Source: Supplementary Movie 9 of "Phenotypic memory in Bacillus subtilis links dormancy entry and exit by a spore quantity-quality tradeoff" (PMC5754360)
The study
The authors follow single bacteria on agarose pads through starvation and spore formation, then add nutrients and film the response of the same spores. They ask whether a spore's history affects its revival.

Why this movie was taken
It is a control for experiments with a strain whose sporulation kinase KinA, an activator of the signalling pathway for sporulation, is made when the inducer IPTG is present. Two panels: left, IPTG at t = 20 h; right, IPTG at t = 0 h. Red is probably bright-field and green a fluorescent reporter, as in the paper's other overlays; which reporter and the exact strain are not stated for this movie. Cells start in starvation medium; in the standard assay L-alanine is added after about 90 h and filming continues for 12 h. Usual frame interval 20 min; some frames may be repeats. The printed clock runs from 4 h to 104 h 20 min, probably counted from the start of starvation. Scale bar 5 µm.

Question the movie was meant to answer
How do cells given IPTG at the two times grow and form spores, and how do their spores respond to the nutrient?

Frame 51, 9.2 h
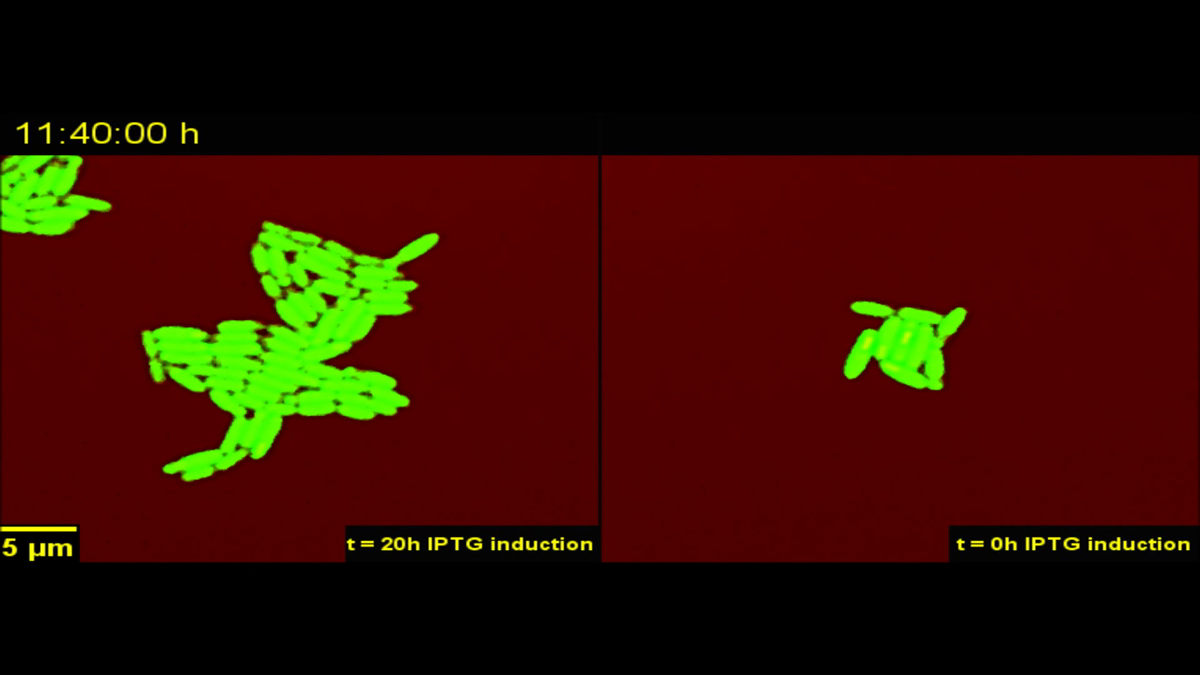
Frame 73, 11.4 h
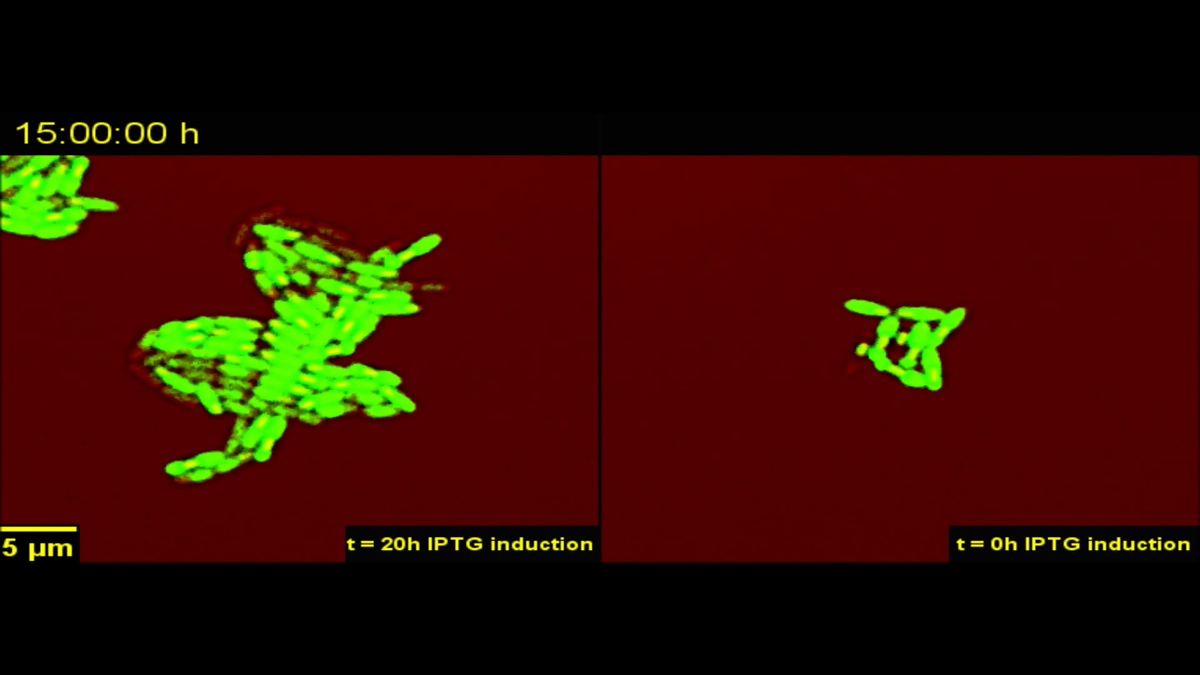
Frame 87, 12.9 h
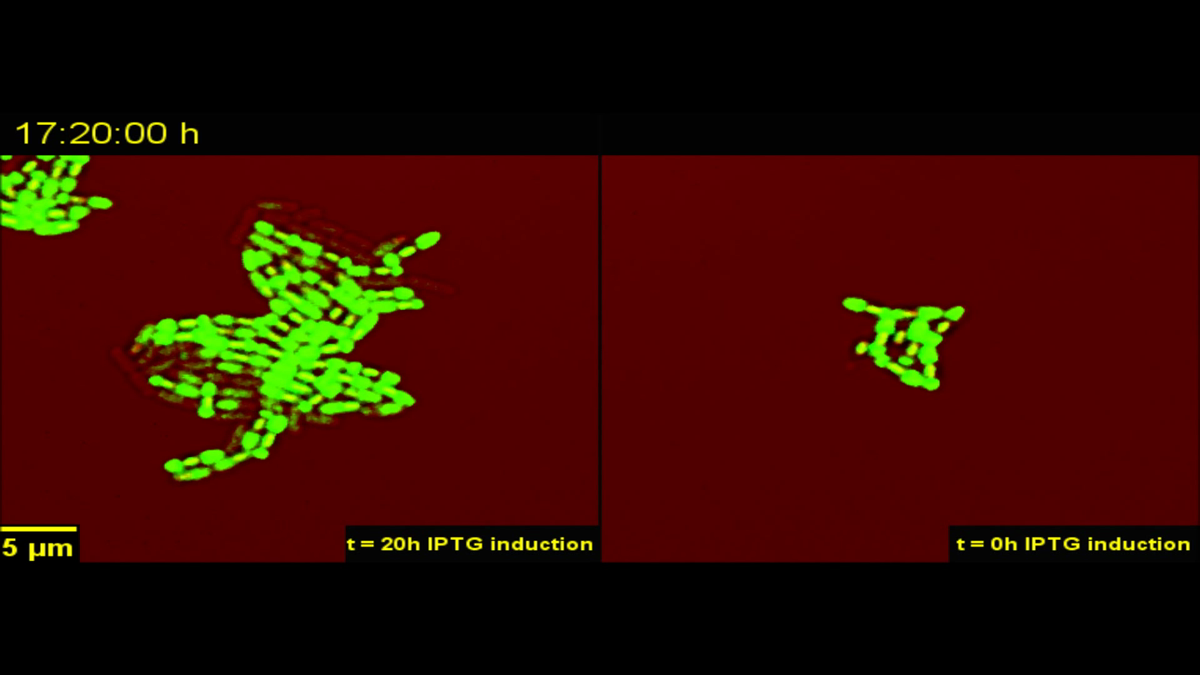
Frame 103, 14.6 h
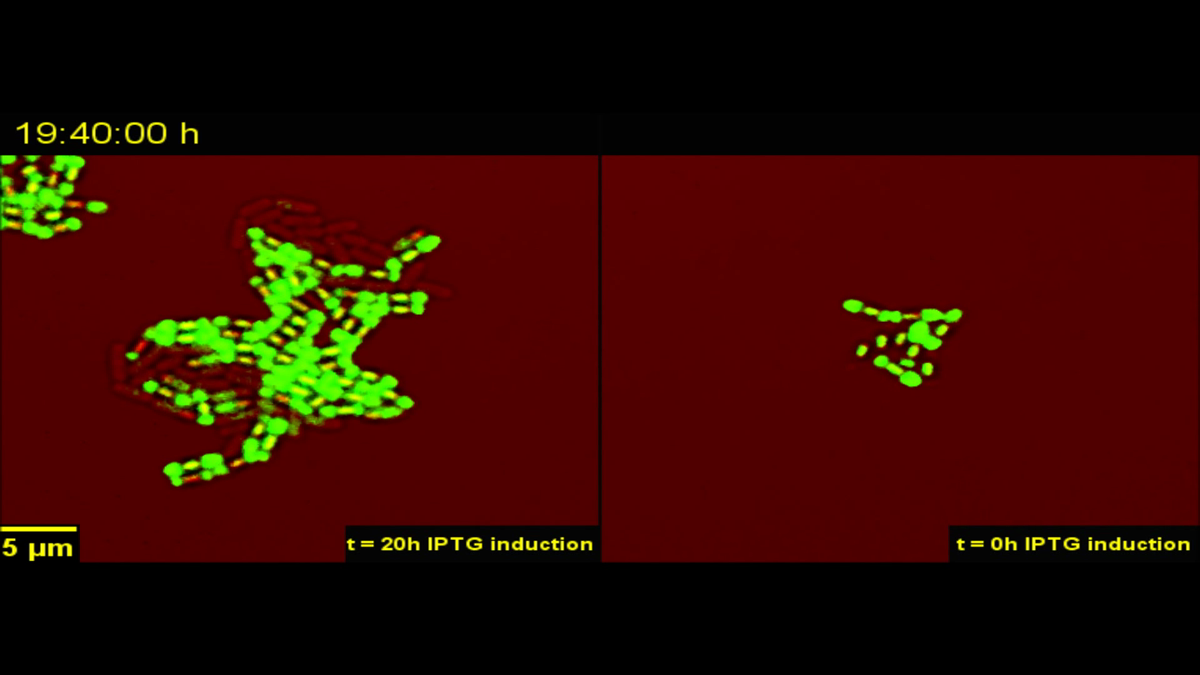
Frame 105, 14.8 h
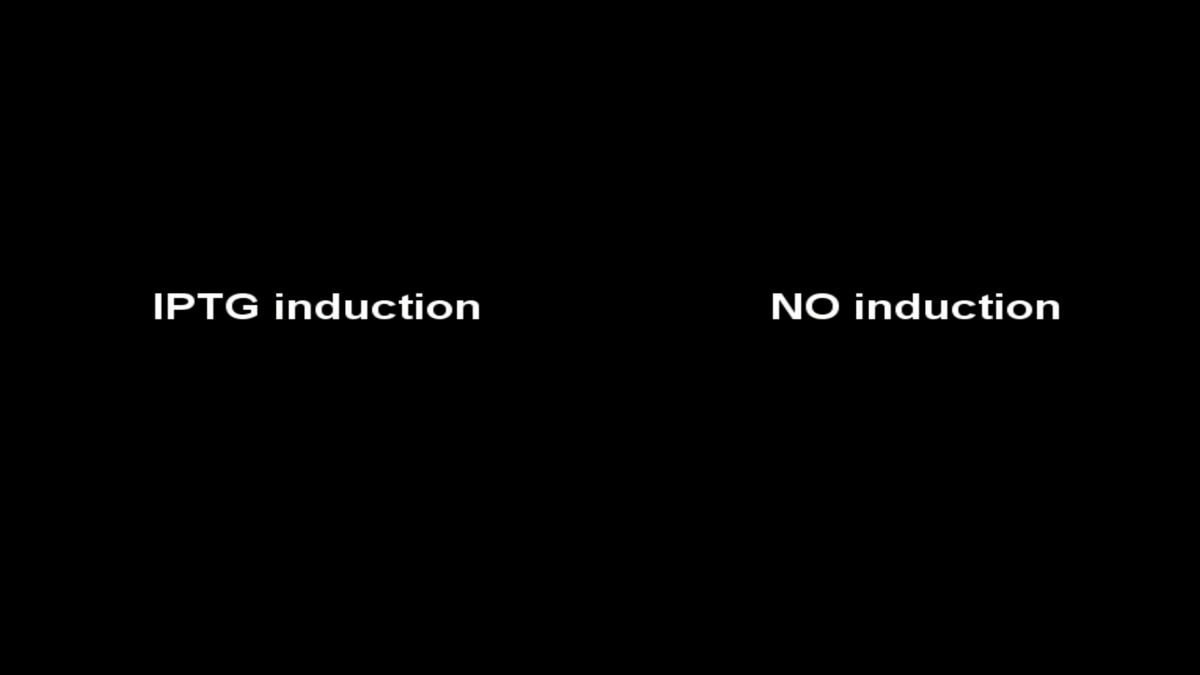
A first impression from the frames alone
Non-sporulating rods lose reporter faster than their modest growth seems able to dilute it. Seen: from about 12:40 to 19:40 these rods go from full reporter signal through a grainy stage to almost none, with outlines unbroken. They lengthen only slowly, and only a few dozen exist at 20:00. About 35 spores formed from such rods carry under a tenth of the reporter in first-wave spores. Established: a ten-fold fall by dilution alone needs more than three doublings. Inference: dilution after reporter shut-off, as the notes proposed, is probably insufficient. Active proteolysis, or leakage through a repairable envelope injury (for example from cannibalism toxins made by Spo0A-active sisters), could contribute. If the degradation is general, these rods may recycle their own protein to fund the late growth that ends in reporter-poor spores.

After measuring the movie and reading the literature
Fading of pale rods: extra loss not shown
Bacteria that put off making spores do lose their fluorescent enzyme tag, but the four families traced in this movie kept growing (2.6- to 4.5-fold), and the movie's clipped contrast cannot show whether anything beyond ordinary dilution by growth is happening.

When a starving Bacillus subtilis microcolony sporulates, some rods hold back. The first reader saw them lose their signal while seeming to grow little, and proposed proteolysis or leakage. The fade is real. The claim that growth is too small is not, and the deciding test, raw reporter totals per lineage, cannot be run on these movies.

The signal is Ald-mCherry from its own promoter, in a strain with inducible KinA. Between 12:40 and 19:40 pale rods in the left panel fade from bright to grainy to nearly dark with intact outlines. I traced four lineages. Three in the upper wedge grew 2.6-, 4.5- and 2.8-fold, together 3.3-fold as three rods became thirteen (tracing error gives about 2.75-3.85). One on the left shoulder grew 2.75-fold by 17.3 h.

Evidence for extra loss comes first. Displayed signal fell faster than length grew in 6 of 6 lineages, four here and two in Movie 6. A fit with decay of about 0.4/h and little offset beats pure dilution with a high black level, rms 2.8 against 8.6. In Movie 6 the displayed mean fell about 4-fold for 1.6-1.75-fold growth with only 5-6% of pixels black, so an offset has to be assumed to save dilution.

Against extra loss stand the paper's measured values. Background-subtracted Ald-mCherry in cells that become late spores drops 2-3-fold over these hours, read by eye from Fig. 8a, and GFP from the same promoter about as much (Supp. Fig. 8). Growth of 3.3-fold covers that. Fig. 10d shows that the Movie 9 strain, uninduced as it is before 20 h, resembles the Fig. 8a strain in spore fluorescence and yield. Late spores carry a third, not a tenth, of the early signal in Fig. 8c. Green in Movie 9 is also clipped: 90% of rod pixels are near zero at the end. I therefore put dilution plus display offset at 70% and added proteolysis at 25%.

Leakage is unlikely. Non-sporulating rods keep mCherry in Movie 1 and gain it in Movie 2, though continued synthesis weakens this control, and the fading rods divide.

The source paper already uses this decline as its memory mechanism and names 'dilution by growth and possibly degradation'. Growth before deferred sporulation is also known (PMC3269414). Left as new are only the growth measurements and the caution about display. Cause and mechanism beyond dilution remain untested.

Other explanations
1. Proteolysis on top of dilution: 25%. For: 6 of 6 displayed curves outrun growth, and decay of 0.3-0.4/h fits best with a small offset; the paper allows 'possibly degradation'. Against: published background-subtracted decline (2-3-fold) is no larger than measured growth (x3.3), and plain GFP falls similarly. Predicted stability from ProtParam is weak evidence. Untested: protease mutant, stable second reporter in the same cells.
2. Leakage through a repairable envelope injury: 3%. Against: outlines and bright-field steady, rods divide and later spores appear in the same place; non-sporulating rods among sporulating sisters keep mCherry in Movie 1 (median R-B of GFP-low area 36-42 from 12 to 22 h) and gain it in Movie 2. Continued synthesis limits this control. Untested: integrity dye, toxin mutants.
3. General protein recycling to fund growth: 1%. No specific evidence; untested.
4. Bleaching or focus alone: 1%. Outlines stay sharp; neighbours stay bright, though saturated.

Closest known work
PMC5754360 (source, opened): same reporter, same decline, dilution proposed and degradation left open. Left as new here: only the traced growth figures, and the caution that the display cannot decide. PMC3269414 (opened by passages): cells divide about 5.5 rounds on resuspension pads before sporulating; states that cell components dilute out with growth; no Ald. PMC5746743 (abstract only): ClpP substrates in glucose starvation, bulk; makes proteolysis plausible. PMC13343845 (abstract only): cannibalism toxins thought to lyse non-producers; the abstract describes no leak and repair in growing rods.

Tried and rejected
My first trace of the Movie 6 flank lineage (x1.83 growth, 3.1-fold fall) used a line off the cell axis in its last frame; the retrace gives x1.58 and 2.1-fold over 11.7-14.3 h and replaces it. Summing displayed green per lineage, the first reader's test, gave a 25-fold fall but is invalid with clipping and offset. The censored-normal estimate below black was unstable after 17 h. Fits with offset and decay did not separate them. Automatic segmentation was not tried because saturated, packed cells merge.

